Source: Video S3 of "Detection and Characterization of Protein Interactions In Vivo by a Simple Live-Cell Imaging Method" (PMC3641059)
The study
The authors develop PICT, an assay in living budding yeast (Saccharomyces cerevisiae). Rapamycin links an FRB-tagged bait protein to an FKBP-tagged anchor, Pil1-RFP-FKBP, held at small static sites on the plasma membrane; a GFP-tagged prey bound to the bait would be carried there too. Strains carry tor1-1 and lack FPR1, so they resist rapamycin.

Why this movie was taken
It combines PICT with fluorescence recovery after photobleaching (FRAP, 488 nm laser) for one bait-prey pair from a MAPK signalling cascade. The bait is Ste11-FRB (not fluorescent) and the prey is Ste50-GFP. The single greyscale panel appears to be the GFP channel, so brightness reports Ste50-GFP. The arrow marks the anchoring site that is bleached. The printed clock runs from -90 to 450 s over 55 frames, about 10 s apart if evenly spaced; zero is presumably the bleach. No scale is given.

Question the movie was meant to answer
How does the GFP signal at the targeted anchoring site behave before and after bleaching, and does the prey exchange there over this time?

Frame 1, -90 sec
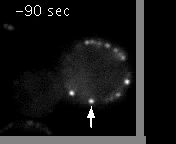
Ste50-GFP is already concentrated at anchoring sites on the plasma membrane of this yeast cell, which implies that rapamycin has been added and the bait has captured its prey. Ste50 is an adaptor for the MAPK kinase kinase Ste11. From other work, the two bind through their SAM domains and act together in the mating, filamentous-growth and osmostress pathways. Here rapamycin ties Ste11-FRB to Pil1-RFP-FKBP. Pil1 is a core eisosome protein, and eisosomes are stable assemblies beneath the membrane, so Ste50 should reach them only by holding on to Ste11.

The cell edge carries discrete puncta, three of them much brighter than the rest, including the arrowed one, while a row of dimmer sites lines the opposite cortex. The brightness differences probably reflect anchor size and focus as well as Ste50 load. A weak haze inside the cell suggests some Ste50 remains cytosolic, although autofluorescence and out-of-focus light could contribute. The adjoining dim lobe, a bud or a neighbour, shows no clear puncta.

Bleaching will destroy GFP at the arrowed site without removing the proteins. Recovery would require unbleached Ste50 to arrive, alone or bound to Ste11; lasting darkness would mean little exchange or too little free Ste50. The untouched puncta serve as controls for imaging loss.

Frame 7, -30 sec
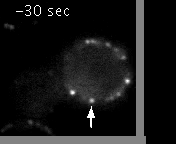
Ste50-GFP stays held at the same cortical anchors through this pre-bleach minute. The pattern of bright and dim puncta around the cell persists with no site moving along the membrane, appearing or vanishing, as expected if Ste11-FRB tethers the prey to immobile Pil1 assemblies. A stable pattern does not show that individual Ste50 molecules stay put, because balanced binding and release would look the same, and that is what the bleach should separate.

The arrowed site weakens slightly, then drops clearly at -30 s, while the other two bright puncta stay strong. The clock is still before zero, and the cell and its neighbours shift slightly at the same moment, with some dim cortical sites blurring and one in the neighbouring cell sharpening. A small change of focus is therefore the likelier cause; local Ste50 loss is possible but unsupported so far. The pre-bleach level at this site is thus not perfectly steady, which matters when judging recovery.

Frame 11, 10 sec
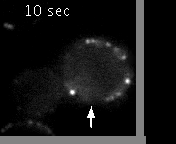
The laser has now destroyed the GFP on the Ste50 held at the arrowed anchor. The site keeps its reduced but fairly steady brightness through 0 s, then by 10 s is indistinguishable from the faint haze around it. The bright anchors on either side and the dimmer cortical row persist, so a focus shift or general release of Ste50 from Ste11 is unlikely. The loss fits a bleach confined to one site just after zero.

Bleaching probably leaves the Pil1 anchor, Ste11-FRB and Ste50 in place, with the Ste50 now dark. Fluorescence can then return only if dark prey leaves, or spare sites remain, and bright Ste50 arrives. Freely diffusing cytosolic protein typically crosses a yeast cell within seconds, yet no punctum has re-formed by this first post-bleach frame. That argues against near-complete exchange within a few seconds, but slower turnover, or recovery limited by a scarce free pool, remains possible.

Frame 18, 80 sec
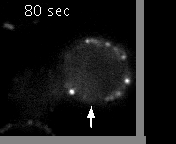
Ste50 at the bleached anchor is not visibly replaced by fluorescent protein over the next 70 s: the arrowed site stays at the level of the surrounding haze, and no punctum rises steadily there. Freely diffusing protein should have had ample time to cross the cell, so delivery by simple diffusion is unlikely to be the limit. Dark Ste50 probably still occupies its Ste11-FRB partners, so bright prey finds few vacant sites. A nearly depleted pool of free fluorescent Ste50 would give the same result, since the weak internal haze may be partly autofluorescence.

The two unbleached bright anchors hold their positions and stay far brighter than the haze, which makes defocus or general bleaching a poor explanation for the missing spot. How much GFP they keep in absolute terms cannot be read, because the brightness scale seems to be reset in every frame and would hide a loss shared by the whole cell. They also show no sign of passing Ste50 along the membrane to the dark site, consistent with Pil1 assemblies being static. The dimmer cortical sites vary only slightly. Rapid turnover now looks less likely, but slow exchange over minutes remains open.

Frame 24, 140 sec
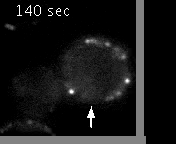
Ste50-GFP still does not visibly refill the bleached anchor. At 140 s the arrowed cortex remains at haze level, and a faint patch nearby only flickers without growing into a punctum. If most bound Ste50 turned over within about a minute, a substantial signal should have returned by now, so the exchangeable fraction is probably small or its turnover slow.

The two bright anchors stay in place and keep their contrast with the haze, so fluorescent Ste50 is still present in the cell, although imaging has probably bleached some of it everywhere. A depleted free pool alone would therefore hardly keep the site dark if binding were loose: prey released from the bright anchors would replenish that pool as dark prey left. Dark Ste50 rebinding locally could still slow recovery.

Bright Ste50 could also arrive by exchange of whole Ste11-Ste50 complexes, so the darkness argues against fast turnover at the rapamycin link as well. Slight blurring of some dimmer cortical sites does not clearly indicate prey release.

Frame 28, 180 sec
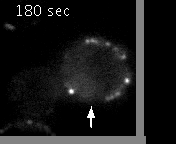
Ste50 at the bleached anchor still shows no visible exchange three minutes after the bleach: the arrowed cortex stays at haze level and no punctum forms there. Even a replacement half-time of about three minutes should by now have restored roughly half the signal, if fluorescent prey were readily available. Most of the dark Ste50 is therefore probably held for longer than that, or is rebinding locally. A small recovered fraction could still hide in the haze.

The haze inside the cell is uneven, as it has been since the first frame: it is nearly twice as strong in the cytoplasm near the bleached site as toward the opposite side, and that contrast is only marginally greater now. The darker zone may be a vacuole that excludes Ste50-GFP, which would make part of the haze a free cytosolic pool, though out-of-focus light could also contribute. If so, bright prey lies close to the dark anchor without visibly accumulating on it, which favours a lack of vacant Ste11 sites over a lack of supply. The unbleached anchors remain bright and fixed.

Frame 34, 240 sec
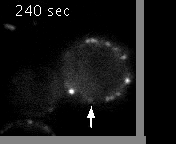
Ste50 at the bleached anchor regains a small fluorescent signal for the first time at 240 s. The arrowed cortex stays close to haze level through 230 s, then a faint patch stands out there, reaching roughly a fifth of the punctum's level just before the bleach. It could be bright Ste50 binding to sites vacated by dark prey. However, steady exchange should build up gradually, whereas most of this rise comes within about 10 s. Other cortical sites sharpen or fade by 10 to 20% around the same time, so a small focus change that reveals residual signal is as likely. It is also seen so far in only one frame; only persistence and steady growth would make it recovery.

The haze near the bleached site fades slightly over this minute, while it stays strong beside the bright anchor nearest the adjoining lobe. That fits cytoplasm displaced around a moving vacuole, or a changing focal plane, so a prey pool beside the dark anchor is only a tentative inference. The unbleached anchors keep their places and still stand out strongly from the haze, so there is no sign of general release.

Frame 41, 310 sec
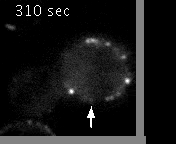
Ste50 at the bleached anchor keeps the small signal it gained at about 240 s, without adding to it. The faint patch at the arrowed cortex is present throughout the interval to 310 s, at about 15% of the brightness of the unbleached anchors, or roughly a fifth of its own level just before the bleach, with only small fluctuations. It is therefore real signal at or near the anchor rather than a one-frame fluctuation.

A step followed by a flat level is not what slow exchange of the whole population predicts, because that should keep brightening the site; with ample bright prey, a five-minute half-time would have restored about half the signal. A few Ste50-GFP molecules that escaped bleaching, brought into view by a focus change, would fit. So would a single arrival of a small cluster, or a small exchangeable fraction, although the long dark period before the step makes that last reading less natural. Most Ste50 seems to be held for longer, or to rebind locally before escaping.

The unbleached anchors still hold Ste50-GFP in place, with only slight variation at the dimmer sites, so the tether as a whole remains intact.

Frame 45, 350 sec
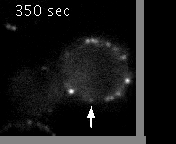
Ste50 at the bleached anchor remains mostly unreplaced almost six minutes after the bleach, but a small fluorescent amount is now consistently held there. The faint punctum at the arrowed cortex persists through this interval at about a sixth to a fifth of the brightness of the unbleached anchors. Its persistence in one place supports anchored Ste50-GFP over passing cytosolic haze.

That fraction is not clearly growing: the punctum looks a little more distinct at 350 s, but the gain is no larger than its frame-to-frame variation. At 350 s a dim cortical site between two others on the far side also stands out better, and a faint spot appears within one frame at the edge of the adjoining lobe near this cell, where none was seen before. Such abrupt gains elsewhere make a small focus shift a plausible cause here too. Very slow exchange, with a half-time well beyond six minutes, or a few unbleached molecules would both fit.

The two bright anchors stay fixed and far brighter than the haze, so Ste11 still retains prey elsewhere.

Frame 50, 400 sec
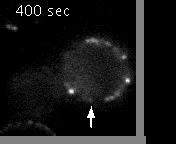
Ste50 at the bleached anchor is still mostly unreplaced at 400 s. The faint arrowed punctum stays visible to 370 s, dips at 380 s, returns at 390 s and is somewhat blurred at 400 s, without a lasting rise or loss. The faint spot on the adjoining lobe also fades by 400 s, and dim cortical sites blur and sharpen from frame to frame, so changing focus and growing noise probably explain much of this flicker.

A small fluorescent fraction that does not grow fits Ste50-GFP molecules that survived the bleach, or a small amount that arrived earlier, better than ongoing turnover of the whole population. If bright prey is available, most Ste50 probably stays with its Ste11-FRB anchor for well over six minutes, or rebinds there before escaping. The two bright anchors remain in place and far brighter than the bleached site. Since imaging loss or general release should affect all three anchors, neither explains the gap between them.

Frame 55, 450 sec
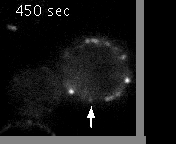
Ste50 at the bleached anchor ends the movie mostly unreplaced, seven and a half minutes after the bleach. The arrowed punctum is still only a faint spot, a little weaker around 430 s and a little clearer at 440 and 450 s, which is within its earlier flicker. At about 15% of the brightness of the unbleached anchors it holds roughly a quarter of its level just before the bleach, or a sixth of its level at the start. Both unbleached bright anchors keep their place. Their steady look probably hides a shared loss, because the brightness scale seems reset in each frame and the growing grain suggests that roughly half the cell's GFP signal has bleached during imaging. Measured against them, the bleached site still has not caught up.

If bright prey was available, most Ste50 at this site exchanged little, with a half-time probably longer than the recording. That fits a long-lived Ste11-Ste50 complex on a rapamycin link that also holds, although rapid rebinding among crowded Ste11-FRB could look the same. Laser damage to the site is a further possibility, because Pil1-RFP is not shown; the spot's return to the same place suggests that some anchor remains. One site in one cell cannot give a rate.

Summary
In this yeast cell, rapamycin ties Ste11-FRB to Pil1 anchors at the plasma membrane. Ste50-GFP marks those anchors, presumably because it binds Ste11. From -90 to 0 s the prey forms fixed cortical puncta, three of them much brighter than the rest. The arrowed punctum dims by about a quarter at -30 s, probably through a focus shift. Just after zero the laser destroys its GFP, and by 10 s the site matches the surrounding haze, probably leaving dark Ste50 still bound. It stays near that level to 230 s, although freely diffusing protein should cross the cell within seconds. At about 240 s a faint punctum appears within roughly 10 s, then holds near 15% of the brightness of the unbleached anchors to 450 s without growing. The two unbleached bright anchors keep their positions and their contrast with the haze, so prey was not generally released. The brightness scale seems reset in every frame, so overall imaging loss, probably about half the signal, is hidden and only comparisons between sites are safe. The simplest reading is that most Ste50 stays with its anchored Ste11 for many minutes, or rebinds before escaping.

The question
The signal at the targeted site is bright but not perfectly steady before bleaching, disappears by 10 s, and returns only to about a sixth to a quarter of its pre-bleach level by 450 s, measured against the unbleached anchors. Compare -90 s with 80, 180, 250 and 450 s. The answer on exchange is partial. Little net replacement occurred over 7.5 minutes, which favours a stable bait-prey complex. The paper's other movies support this: Syp1-GFP held by Ede1-FRB (Video S4) regains nearly all its signal within 20 s, so the assay can show exchange and the laser need not destroy an anchor; the rapamycin-linked anchor-bait pair (Video S2) does not recover over a similar time. However, rapid local rebinding, scarce free fluorescent prey or local damage could also keep this site dark. One site in one cell gives no rate.

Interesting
The bleached site regains a faint punctum in its original place, in one step near 240 s after almost four dark minutes. Gradual exchange predicts a slow rise instead. Surviving GFP brought into focus, or the arrival of a small cluster, could explain it. I am fairly sure the signal is real, but unsure of its source. Z-stacks at many bleached sites, with Pil1-RFP imaged alongside, would separate these.

Anchors carry very unequal amounts of Ste50-GFP: isolated bright puncta sit on the same cortex as rows of dim ones. The difference is clear; its cause is not. Anchor size, focus or SAM-domain clustering are possible; in other work, Ste50 also forms large oligomers in yeast cells [PMC2291563]. GFP/RFP ratios per anchor, and SAM-domain mutants, would test this.

The adjoining lobe holds mostly haze, with one faint edge spot clearest from about 200 to 300 s and another that appears abruptly at 350 s and then fades. If it is a bud, it may have few anchors; in other work, the tips of new buds initially lack eisosomes [PMC5753163]. I am unsure, because it may be a neighbour out of focus. Z-stacks of Pil1-RFP with a bud-neck marker would settle it.

